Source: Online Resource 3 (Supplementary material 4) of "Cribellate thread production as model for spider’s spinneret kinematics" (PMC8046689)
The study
The authors describe how the spinnerets of the cribellate grey house spider, Badumna longinqua, can move, using videos of anaesthetised and of spinning spiders plus electron microscopy. Spiders were collected in public parks in eastern Australia; no genetic or drug treatment is stated for the spinning recordings.

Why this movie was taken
It shows an awake spider making its capture thread. The spinning apparatus lies at the end of the opisthosoma (abdomen): paired anterior lateral, posterior median (one segment) and posterior lateral spinnerets (two segments), and the cribellum, a flat spigot-bearing plate anterior to them. A combing leg bearing the calamistrum (comb) works at the spinnerets. One panel, no labels, markers or stains; ordinary camera video with a 4x lens under white or red light. Spinning videos were recorded at 120 fps; the playback speed of this file and a scale are not given. The file was matched by file order and content, as its caption is uninformative.

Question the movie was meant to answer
How do the spinnerets, cribellum and combing leg move, and how are their movements related in time and space, during thread production?

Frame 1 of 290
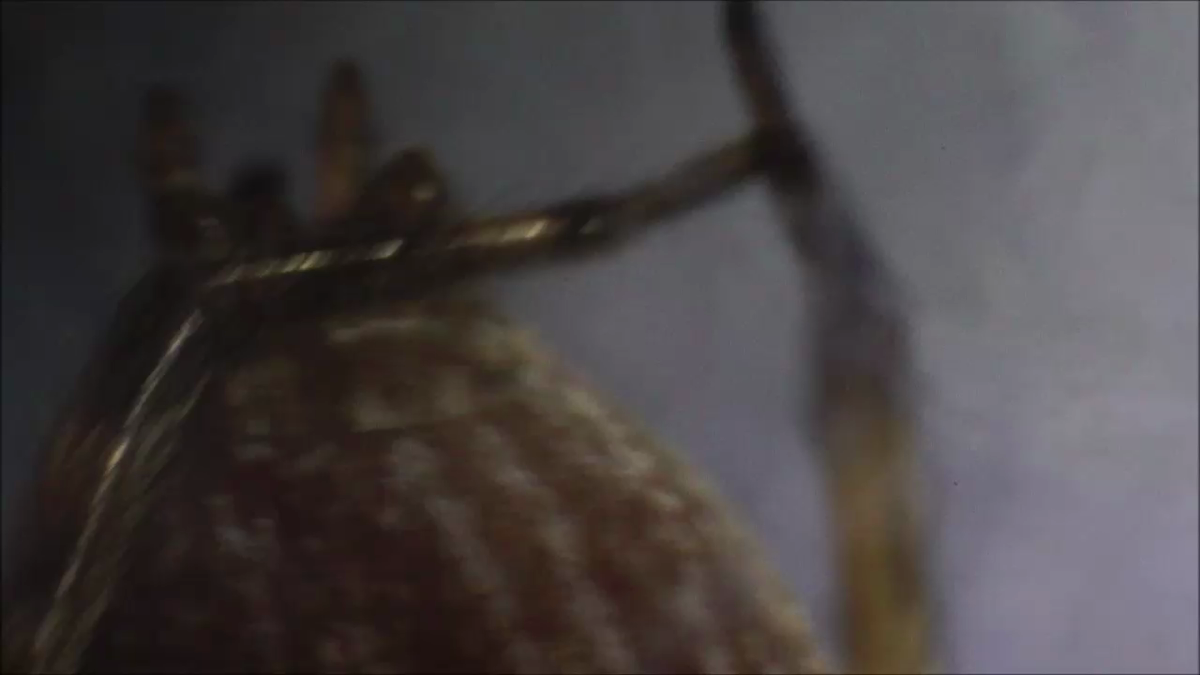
The spider is holding the classic cribellate combing posture, with one fourth leg folded across the end of its abdomen and its tip braced against the other fourth leg, which stands beside the body as a strut. The brace lets the two legs work as one unit, so the comb can swing back and forth at a controlled distance from the body.

In cribellate spiders generally, the calamistrum, a row of setae on the metatarsus, strokes across the cribellum and draws thousands of nanofibres from its tiny spigots. The spinnerets supply the supporting axial fibres and help join them to the nanofibre mat, giving a dry thread that grips prey without glue. Muscles and haemolymph pressure probably both help position the spinnerets. The recording asks how leg and spinneret movements are matched in time and space.

Here the combing leg's metatarsus lies over the cribellar region, just anterior to the spinnerets, so the comb is placed to work, though the leg hides the cribellum itself. Two slender spinnerets, probably the posterior laterals, stand erect and apart, with stouter ones, probably the anterior laterals, near them. The spinning field therefore looks open and active, but one frame cannot show the stroke's direction, and no thread is resolved yet.

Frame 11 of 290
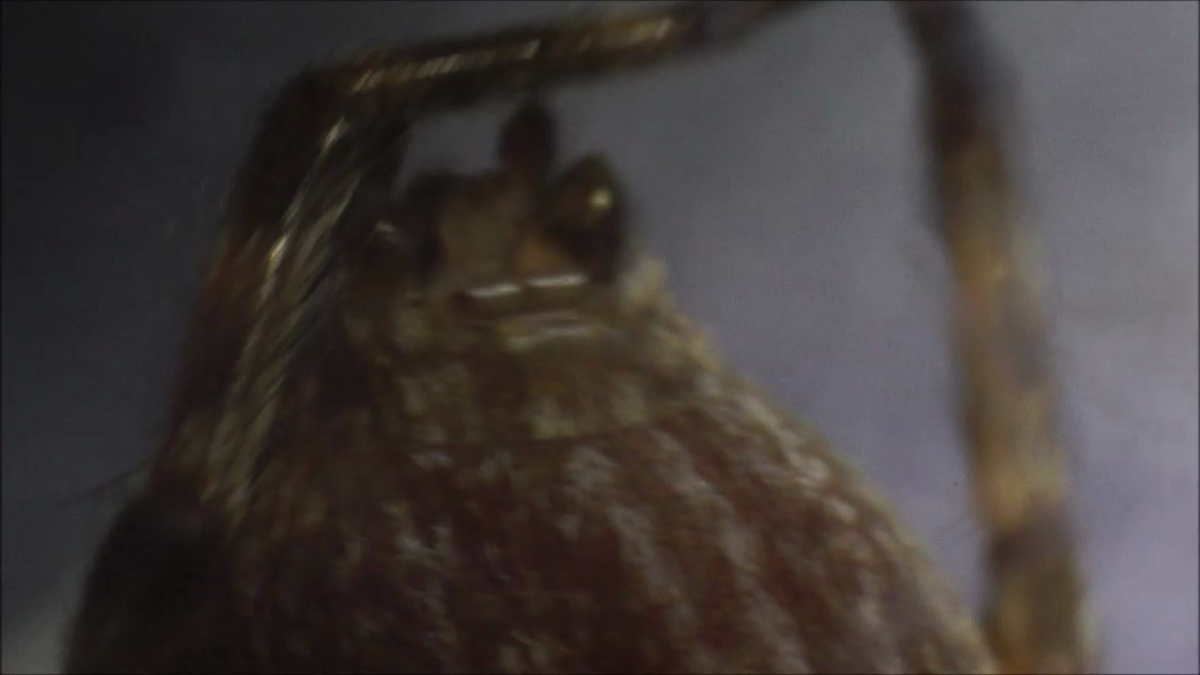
The combing unit has made a backward stroke, carrying the comb from the cribellar region past the spinnerets and behind most of their tips. This is the direction expected if the calamistrum is pulling nanofibres off the spigots and toward the thread, although no fibres are resolved. The abdomen also shifts, but less than the leg: the gap between leg and spinning field truly widens. The strut leg travels backward too, supporting the earlier idea that both legs work as one unit.

As the leg clears, it uncovers a pair of pale transverse bars just anterior to the spinnerets, probably the two halves of a divided cribellum, which fits the comb's starting position.

The spinnerets do not stay erect. The visible slender one, probably a posterior lateral, lowers as the comb passes, then stands up again once it is behind. Muscles probably fold it in step with the stroke, though the leg hides its tip midway and a passive push is possible. Its partner is now hidden by the leg.

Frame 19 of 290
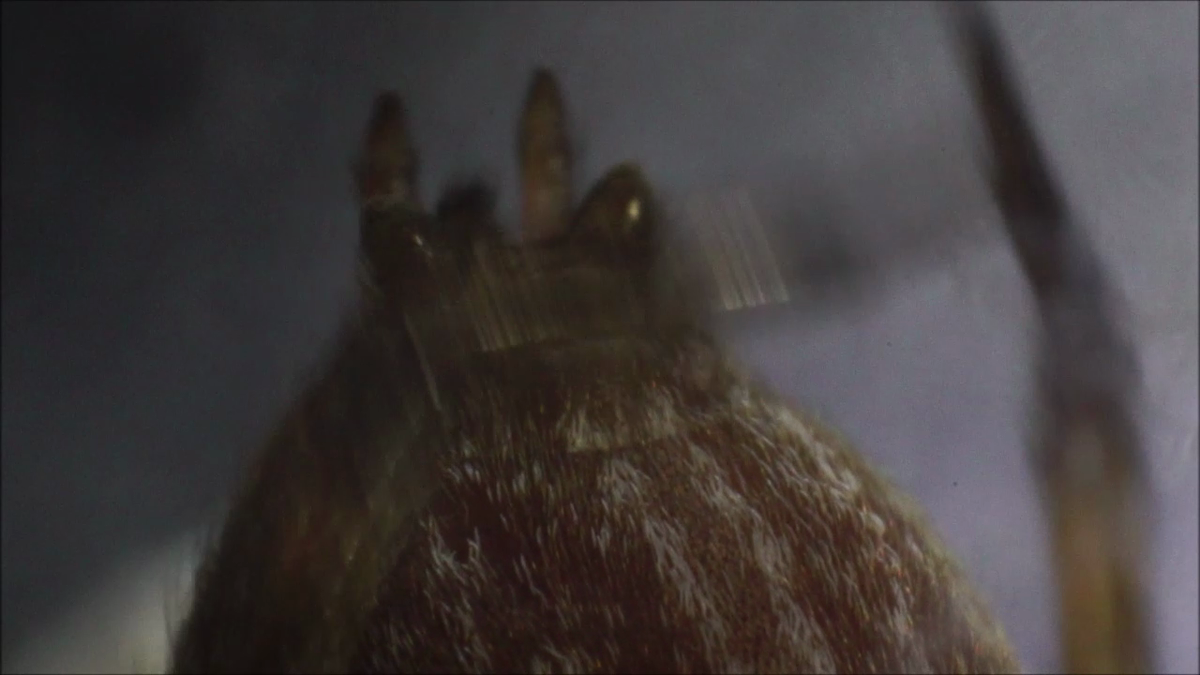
The combing unit finishes its backward stroke and then makes a quick recovery, carrying the metatarsus back over the cribellar region. The leg first slows behind the spinnerets, then sweeps forward within about three frames, blurring into streaks roughly along the body axis. The strut leg shifts forward with it, again as one unit. The slow finish and fast return suggest a working pull followed by a reset, though no fibres are resolved.

The slender spinneret rises to its full length as the comb slows. It stays upright, as does its newly uncovered partner, while the leg passes back over them. The comb probably lifts clear on the return, which would spare the new thread, but this view cannot show its height. Folding therefore seems tied to the backward stroke, whether active or pushed.

The cribellar bars lose their glint before the leg covers them, so the plate may be tilting, although changing light could explain it.

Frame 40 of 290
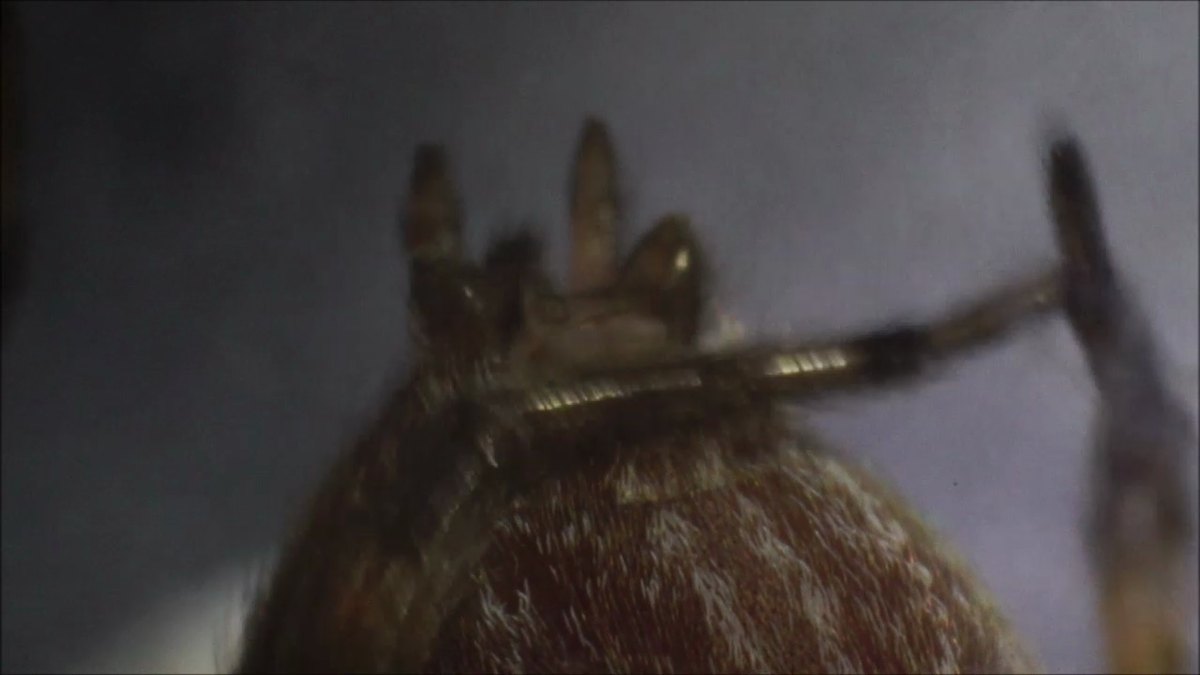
The spider completes a second combing cycle of about twenty frames, much like the first, so this looks like a rhythmic motor programme. The calamistrum leg travels steadily from the spinning field to behind the spinnerets, dwells there, then returns within about three frames, landing just in front of the cribellum. Its tip stays braced on the strut leg, which moves with it in both directions. Nanofibres are probably drawn during the slower backward stroke, though none are resolved.

The slender spinnerets again fold at the same phase: they are upright before the comb reaches them, lowered as it crosses, and the visible one re-erects as the comb moves away. Its tip rises close behind the leg, so contact could hold it down, while active folding to pass the fibres on remains possible.

The cribellar bars also glint during the backward stroke and fade at its end, as before. As they fade, the plate does not disappear: it broadens into two pale, rounded halves, still uncovered when the comb lands. The bars are therefore probably a reflection from a plate that tilts within each cycle, turning its broad face to this view before the comb crosses it.

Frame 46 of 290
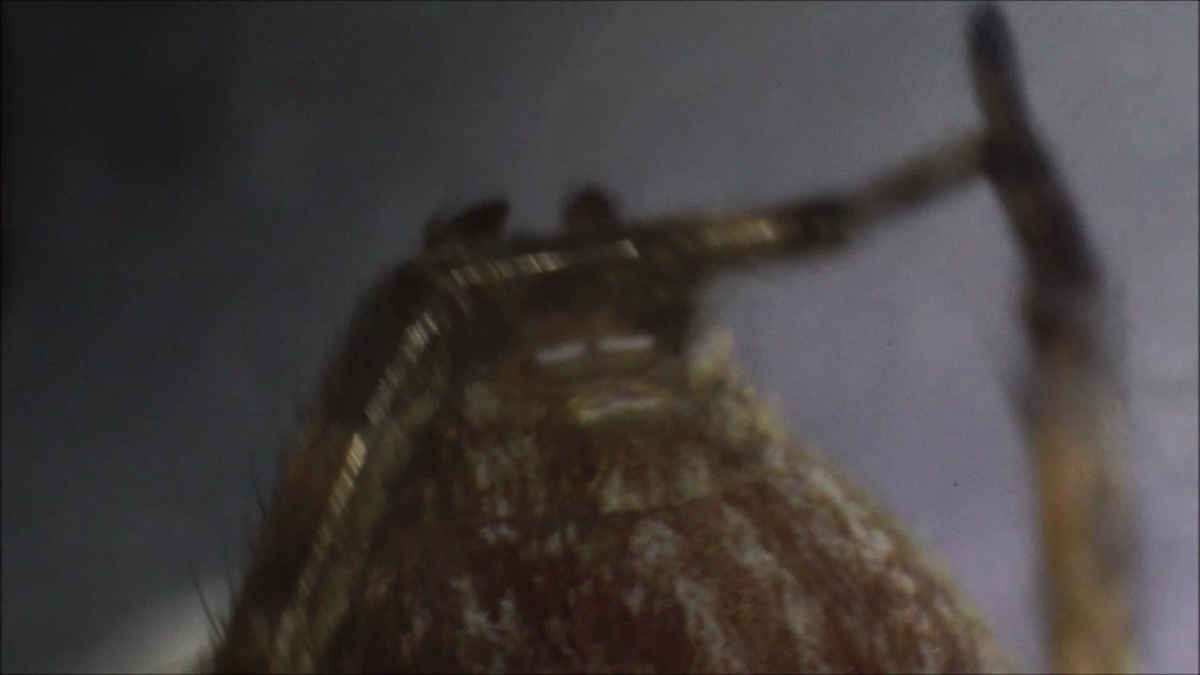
The spider begins the working stroke of a third cycle. The braced combing unit makes one quick backward move from in front of the cribellum onto it, then crosses the plate and the spinneret bases at a steady pace, also shifting slightly toward the combing leg's side. If nanofibres are being caught by the calamistrum, this crossing is probably when it happens, though none are resolved.

The slender spinnerets stay upright until the comb is over the bases, then both lower while it is still short of their tips. Their tips drop toward the advancing leg, and one leans toward the midline. The leg is therefore not simply sweeping the tips backward, which favours active folding, though pressure on the bases or a tilt along the viewing direction could also shorten them in this view.

The cribellum is broad and dull just before the comb crosses it, dull when first uncovered behind the leg, and glints as the spinnerets fold. The plate has therefore probably tilted just after the comb has passed, perhaps turning its spigots in the direction of the pull.

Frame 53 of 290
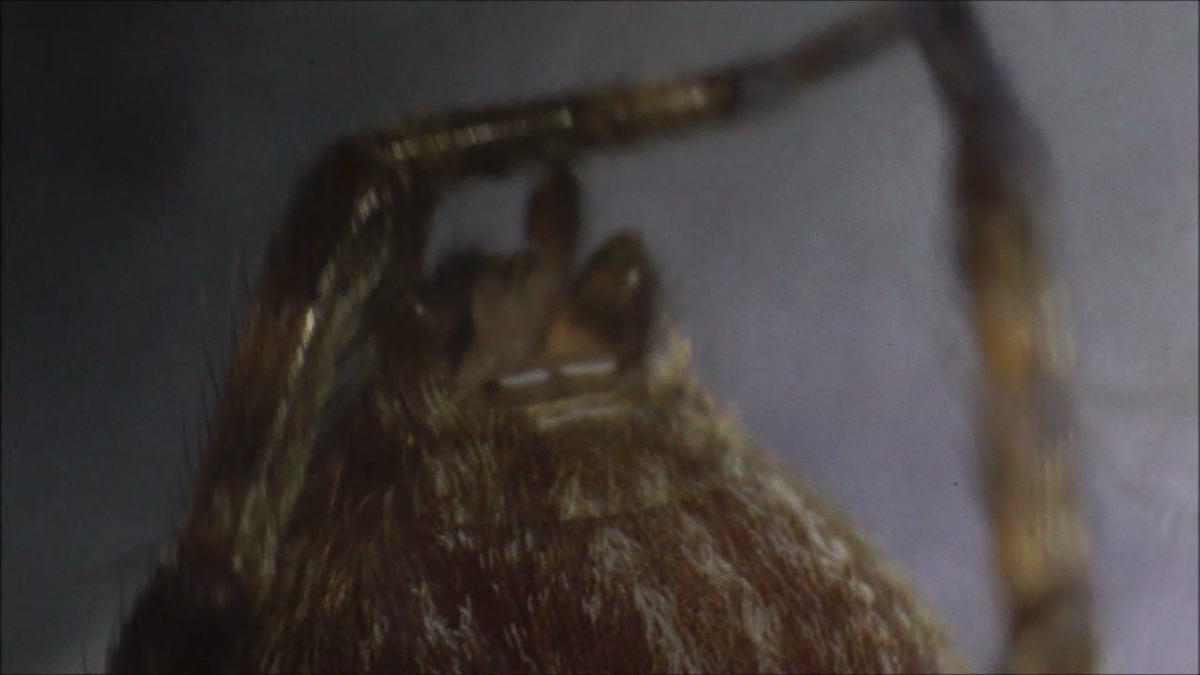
The spider carries the third working stroke past the spinneret tips at a steady pace, and the strut leg again travels with the combing leg. The abdomen shifts forward slightly while the leg moves back, so the comb truly draws away from the cribellum. This is when nanofibres would be lengthening between the two, although none are resolved.

One slender spinneret is shortest in this view as the comb crosses its tip, then re-erects with its tip staying close to the leg's trailing edge. That timing fits a spinneret held down by the comb and released, but also active raising, perhaps to guide the fibres. Its partner does not reappear upright in the open gap; it may still be folded or be hidden against the leg, so the pair may not re-erect symmetrically.

Two dark, stout spinnerets, probably the anterior laterals, flank the midline. Between them stands a pale, lobed structure that was low behind the cribellum when the stroke began. Its place between the other two pairs makes it probably the posterior median spinnerets, raised for the pull, though a sheet of silk over them cannot be excluded. The cribellar bars stay bright and creep toward the fold in front, as a tilting plate would.

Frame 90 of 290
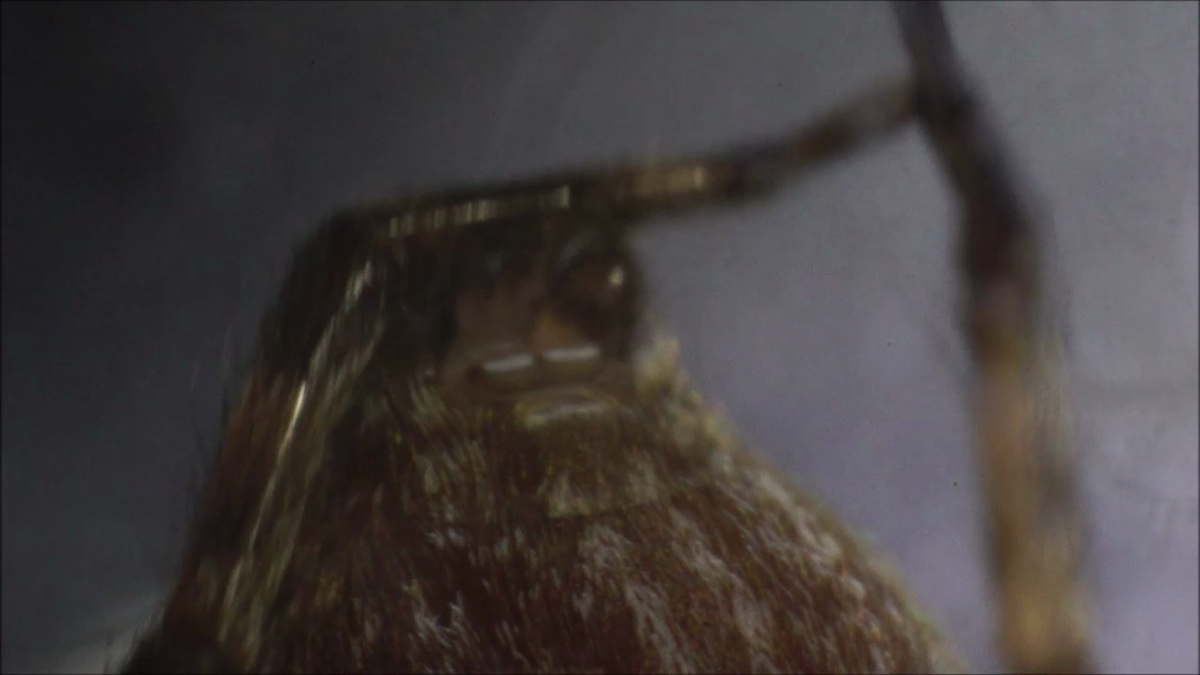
The spider completes the third cycle and a full fourth one, and is now in the fifth working stroke. Matching poses recur about every 21 frames, close to the earlier spacing, so a steady central rhythm, probably adjusted by sensory feedback, is plausible. The calamistrum leg's tip stays braced at about the same place on the strut leg, keeping the comb's path repeatable.

The slender spinneret that seemed missing late in the third stroke is upright by the return, so the pair ends each cycle erect even if one side was hidden or lagged. Both stand while the comb covers the bases, and neither is visible upright now that it has crossed them, repeating the mid-stroke folding.

The cribellar bars are bright mid-stroke but fade in the fourth cycle while the comb is still behind the spinnerets and the plate uncovered. The plate then broadens, and the pale median lobes sink behind it before the comb lands. The leg does not hide these changes, which favours plate and probable posterior median spinnerets resetting together between pulls. Nanofibres remain unresolved.

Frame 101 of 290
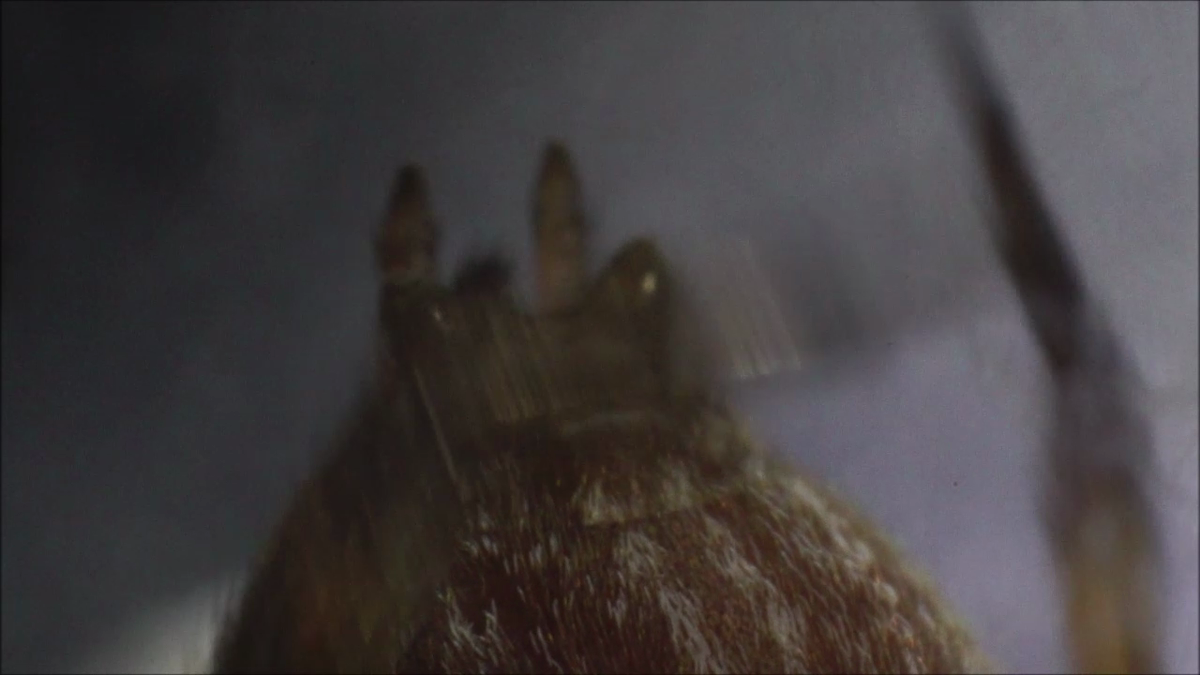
The spider finishes the fifth pull and is partway through the fast reset, about 21 frames after the previous one. The calamistrum leg slows behind the slender spinnerets and nearly pauses, starts forward slightly, then whips back over the spinning field as a blur. The strut leg swings forward with it, so the reset still seems to be driven by the pair of legs.

The cribellar bars stay bright through the steady pull and dull just before the reset, while the plate is still uncovered. The plate then looks broader and the pale median lobes behind it sink. This again fits a plate tilting back, broad face toward this view, as pulling ends, perhaps ready for the next pass of the comb.

One slender spinneret re-erects behind the comb and is fully upright before the reset. Its partner's position was covered by the leg, so its absence need not mean it lagged. Both stand sharp and undeflected while the leg sweeps past, so the comb probably clears them on the way back; in uloborids the leg is known to lift on this return (PMC4785983). Nanofibres remain unresolved.

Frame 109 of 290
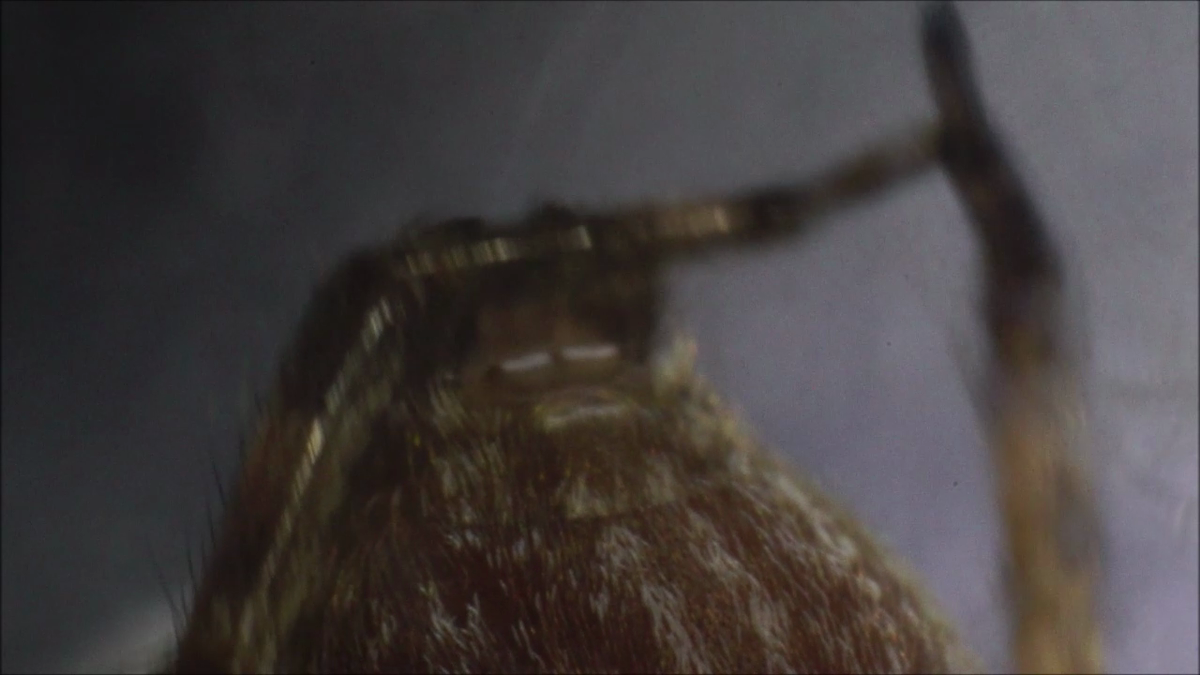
The spider finishes the reset and starts its sixth working stroke. The comb lands just in front of the cribellum, which shows as a broad, dull, two-part plate behind it, moves briskly onto the plate, then draws backward across the spinneret bases at a slower, steady pace. The braced strut leg moves backward with it, and much farther than the abdomen shifts, so any attached nanofibres would now be lengthening, though none are resolved.

Both slender spinnerets are still upright with the comb over their bases. One then leans toward the midline, and within about two frames both drop while the leg is still short of their original tip positions. This repeats the third-cycle sequence and favours active folding over a push on the tips, perhaps to bring their spigots toward the forming thread; pressure on the bases remains possible.

The cribellar bars are already uncovered but dull before the folding, then brighten as the spinnerets drop. A pale fold just anterior is visible throughout, which suggests a local tilt of the plate, just after the comb has crossed it, rather than a general lighting change.

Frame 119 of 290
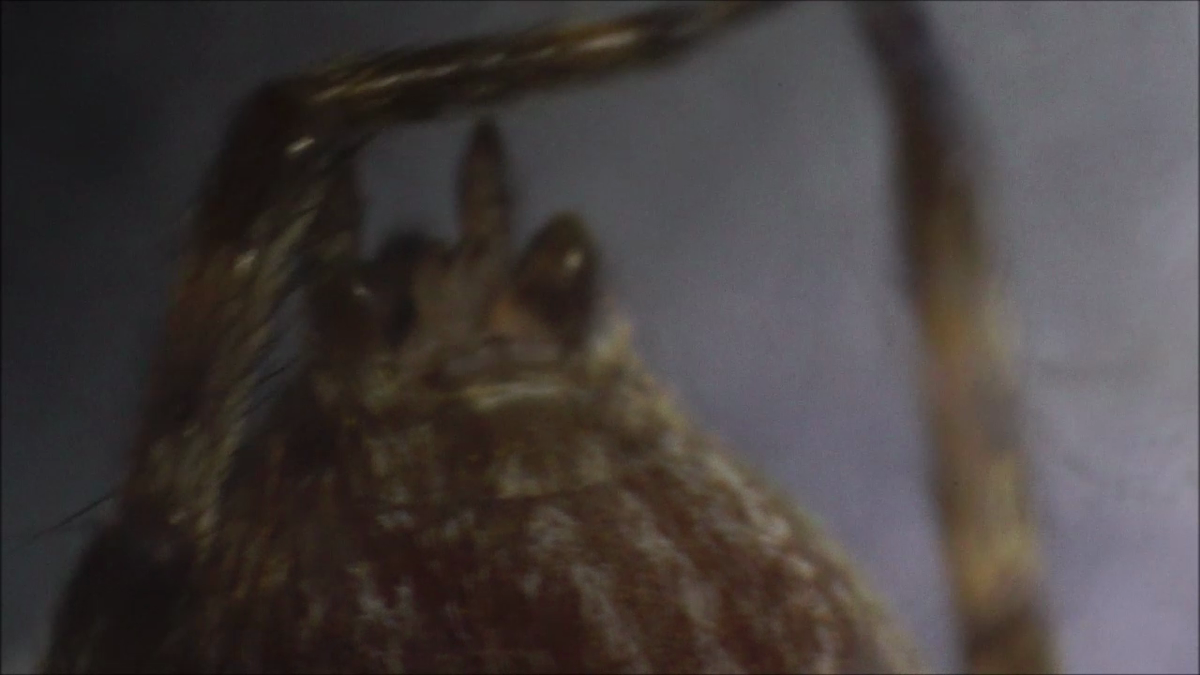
The spider carries the sixth working stroke to its slow end, with the combing and strut legs still travelling backward together until their contact point leaves view. Nanofibres attached to the calamistrum would now be at their longest, though none are resolved.

One slender spinneret re-erects close behind the comb and stands at full length with its tip just clear of the leg. Its partner reappears upright alongside the combing leg before the reset, which strengthens the view that earlier absences were concealment rather than one-sided folding. The close tracking still fits either release from contact or active raising that guides the fibres.

The cribellar bars stay bright through the pull, creeping gradually toward the fold in front of them, and dull only at its end. The abdomen meanwhile drifts toward the combing leg's side and slightly backward, then holds its lengthwise position as the leg slows. Because the creep and dulling do not follow this drift, they probably come from the plate tilting on the abdomen, although body rotation could contribute.

